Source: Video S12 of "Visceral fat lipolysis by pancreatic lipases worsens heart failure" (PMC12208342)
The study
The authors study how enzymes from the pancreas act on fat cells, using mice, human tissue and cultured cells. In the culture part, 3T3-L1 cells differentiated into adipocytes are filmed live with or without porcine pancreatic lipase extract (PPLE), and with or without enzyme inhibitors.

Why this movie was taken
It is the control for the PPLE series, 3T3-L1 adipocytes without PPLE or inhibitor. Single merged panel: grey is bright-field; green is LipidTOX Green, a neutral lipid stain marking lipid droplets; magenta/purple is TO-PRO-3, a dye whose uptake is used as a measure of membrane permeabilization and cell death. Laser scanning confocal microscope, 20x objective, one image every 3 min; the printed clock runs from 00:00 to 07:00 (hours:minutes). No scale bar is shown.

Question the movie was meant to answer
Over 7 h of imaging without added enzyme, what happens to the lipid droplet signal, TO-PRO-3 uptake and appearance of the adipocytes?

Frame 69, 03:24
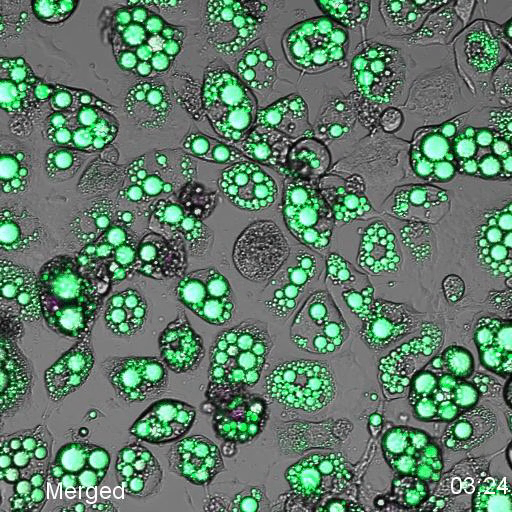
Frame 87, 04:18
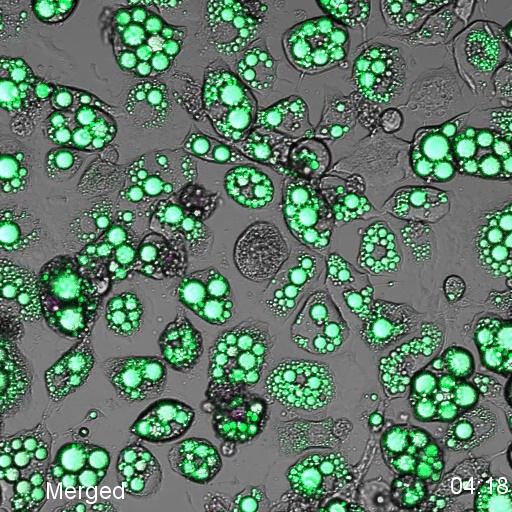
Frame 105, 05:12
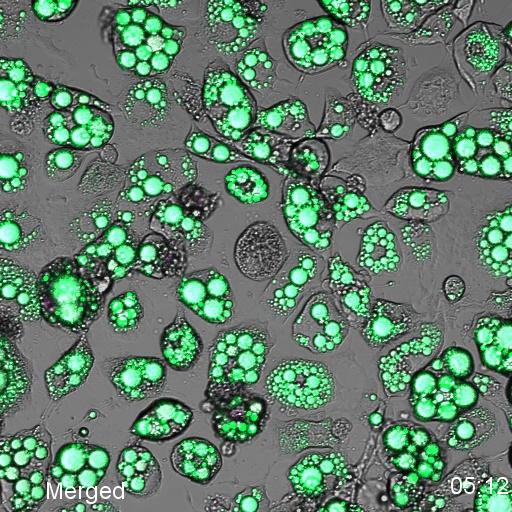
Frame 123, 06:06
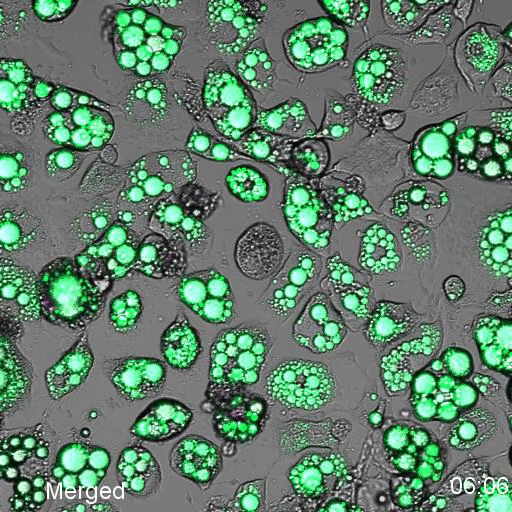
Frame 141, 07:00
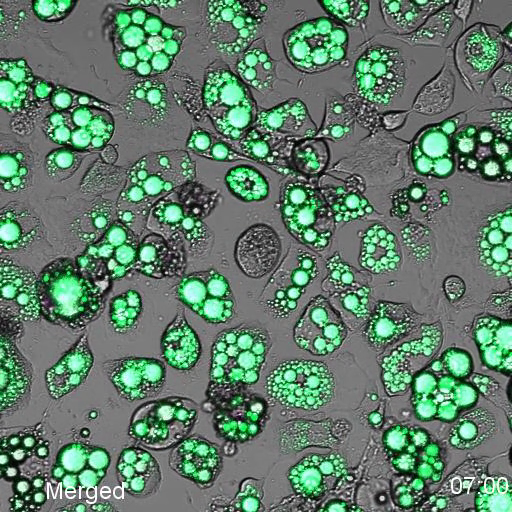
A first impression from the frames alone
Droplets gain dark rims and lose LipidTOX cell by cell, well before TO-PRO-3 appears. Seen: from about 05:24 every droplet in each affected cell darkens at its rim and dims, while touching neighbours keep their stain. In one cell weak TO-PRO-3 appears only at about 06:48. The switch stops at the cell boundary, so bleaching or a general focus shift is unlikely. Inference: the cytoplasm is diluted or replaced by medium, raising refractive contrast around the oil, and this marks failure earlier than the DNA dye. Alternatives: stain leaving the droplets, partial lipolysis by the cell's own enzymes, or local lifting of the cell out of the optical section. The droplets' bright cores also look smaller, but the dark rim makes size unreliable.

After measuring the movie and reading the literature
Dying fat cells gain dark-rimmed, dimmer droplets
In an untreated fat-cell culture, three cells dim late in the film: their fat droplets gain dark rims and lose about half to two thirds of their green stain over one to two hours, with only a faint trace of the DNA death dye whose timing cannot be fixed.

What cannot be tested comes first: this control exists only as a merged movie, with no z-stack, cytosolic marker or lipase inhibitor, so causes are inferred.

Seen: 3 of 3 named adipocytes change in the last two hours. Rims darken (A 0.31 to 0.42 of the area, B 0.22 to 0.38, C 0.12 to 0.16) and green falls (65 to 30, 52 to 22, 22 to 12) while reference neighbours change little. Against those references the loss is 43-59%, or 50-67% by an estimate less affected by saturation. Display clipping whitens the cores, but green also falls in dark unclipped rims. In the block search all 10 blocks with clear rim gain lie in these cells; 5-6 others lost green without it and were not inspected.

The rims are best read as lytic death with dilution of the cytosol. C balloons and its outline fades, and 3 of 3 phospholipase-treated cells gain the same rims as their outline vanishes and TO-PRO-3 enters. Loss of cytosol itself is not seen; A and B do not clearly balloon.

Two parts of the first reading fail or narrow. 'Well before TO-PRO-3' is secure in 0 of 3 control cells: the tint in A is clear by eye only at frames 137-141, but the noisy unmixed signal steps with the rims (113, 110, 127). Elsewhere the rims lead clearly in 1 of 5 cells, under orlistat, by roughly 1.5 h; the PPLE lead is brief at most, and HbPLA2 cells show one frame or none. Second, diluted cytoplasm does not by itself explain stain loss: whole-cell green holds in 3 of 3 HbPLA2 cells. Against that comparison, their droplet cores fall in G-R and two of four rim values drop slightly; I ascribe the cores to clipping because mid-radius values hold. The orlistat cell loses little at first (41.5 to 38.5) but reaches 35 later, so it does not establish lipolysis. Own-enzyme lipolysis, dye loss and local movement out of section all remain. Core radius falls about 1 px in A and in HbPLA2 cells alike, so shrinkage is not shown.

The source paper reports stain loss alongside TO-PRO-3 under PPLE, and HbPLA2 deaths with droplets kept. Figure 6 shows the control only at 7 h and subtracts it in the plots. Figure 7 was not viewed. The nearest other paper opened, PMC6994697, links falling dry mass in dying cells to propidium iodide onset. What is left as new is small: three untreated adipocytes showing dark rims with an unexplained, cell-confined loss of lipid stain.

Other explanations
1. Global bleaching or focus shift: against, neighbours and field steady; under 0.03.
2. Display clipping: contributes to whitened cores but not to green loss in dark unclipped rims; about 0.05 as sole cause.
3. Local lifting or tilt out of the section: droplets stay sharp with little lateral shift, C spreads rather than lifts; but A and B are at field edges and partly cut off, and there is no z-stack. About 0.3 for the green loss, 0.15 for the rims.
4. Own-enzyme lipolysis: would fit stain kept in HbPLA2 cells only if their enzymes were lost or inactive (not tested); the orlistat cell loses little at first (41.5 to 38.5) but reaches 35 by frames 98-110. No droplet shrinkage shown. About 0.3.
5. Dye leaving without lipid loss: about 0.3; the 3 HbPLA2 cells speak against it as a simple result of permeabilisation.
6. Apparent TO-PRO-3 delay from weak dye and masking by green: about 0.7 for A-C, since the unmixed signal steps with the rims.

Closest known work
PMC12208342 (source, opened): same cells and dyes; reports stain loss alongside TO-PRO-3 under PPLE, and HbPLA2 permeabilisation with droplets kept. The HbPLA2 contrast used here is therefore already in the paper. Left as new: dark rims and cell-confined stain loss in 3 untreated cells.
PMC6994697 (opened): quantitative phase imaging of prostate cell lines; lytic death shows low density, swelling and rupture, and falling dry mass is clearly related to propidium iodide onset. Same: optical thinning of a lytic cell. Differs: no adipocytes, droplets or lipid dye.
Abstract only, not opened: PMC11174527 (holographic tomography of cell death), PMC10987646 (NINJ1 rupture in ferroptosis), PMC5407891 (phase-contrast of 3T3-L1 droplets).

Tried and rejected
Unmixing TO-PRO-3 from merged RGB (green LUT blue share 0.345, fit intercept -5): too noisy for lags, and what it gives speaks against 'well before'. Hinge fits: starts scattered over frames 96-119. Core radius as droplet size: confounded by the rim. Two B droplets were mis-centred; not used. mmc18 has a 450 px field and was not registered to mmc17. Fixed ROIs for TO-PRO-3 in the early dead cells gave no clean fade, so the fading seen by eye is not relied on. Flagged blocks outside A-C (5-6 in the last window, 6 in each earlier window) were not inspected one by one. Searches 24-26 and 35-37 found no adipocyte case; that is not proof of absence.

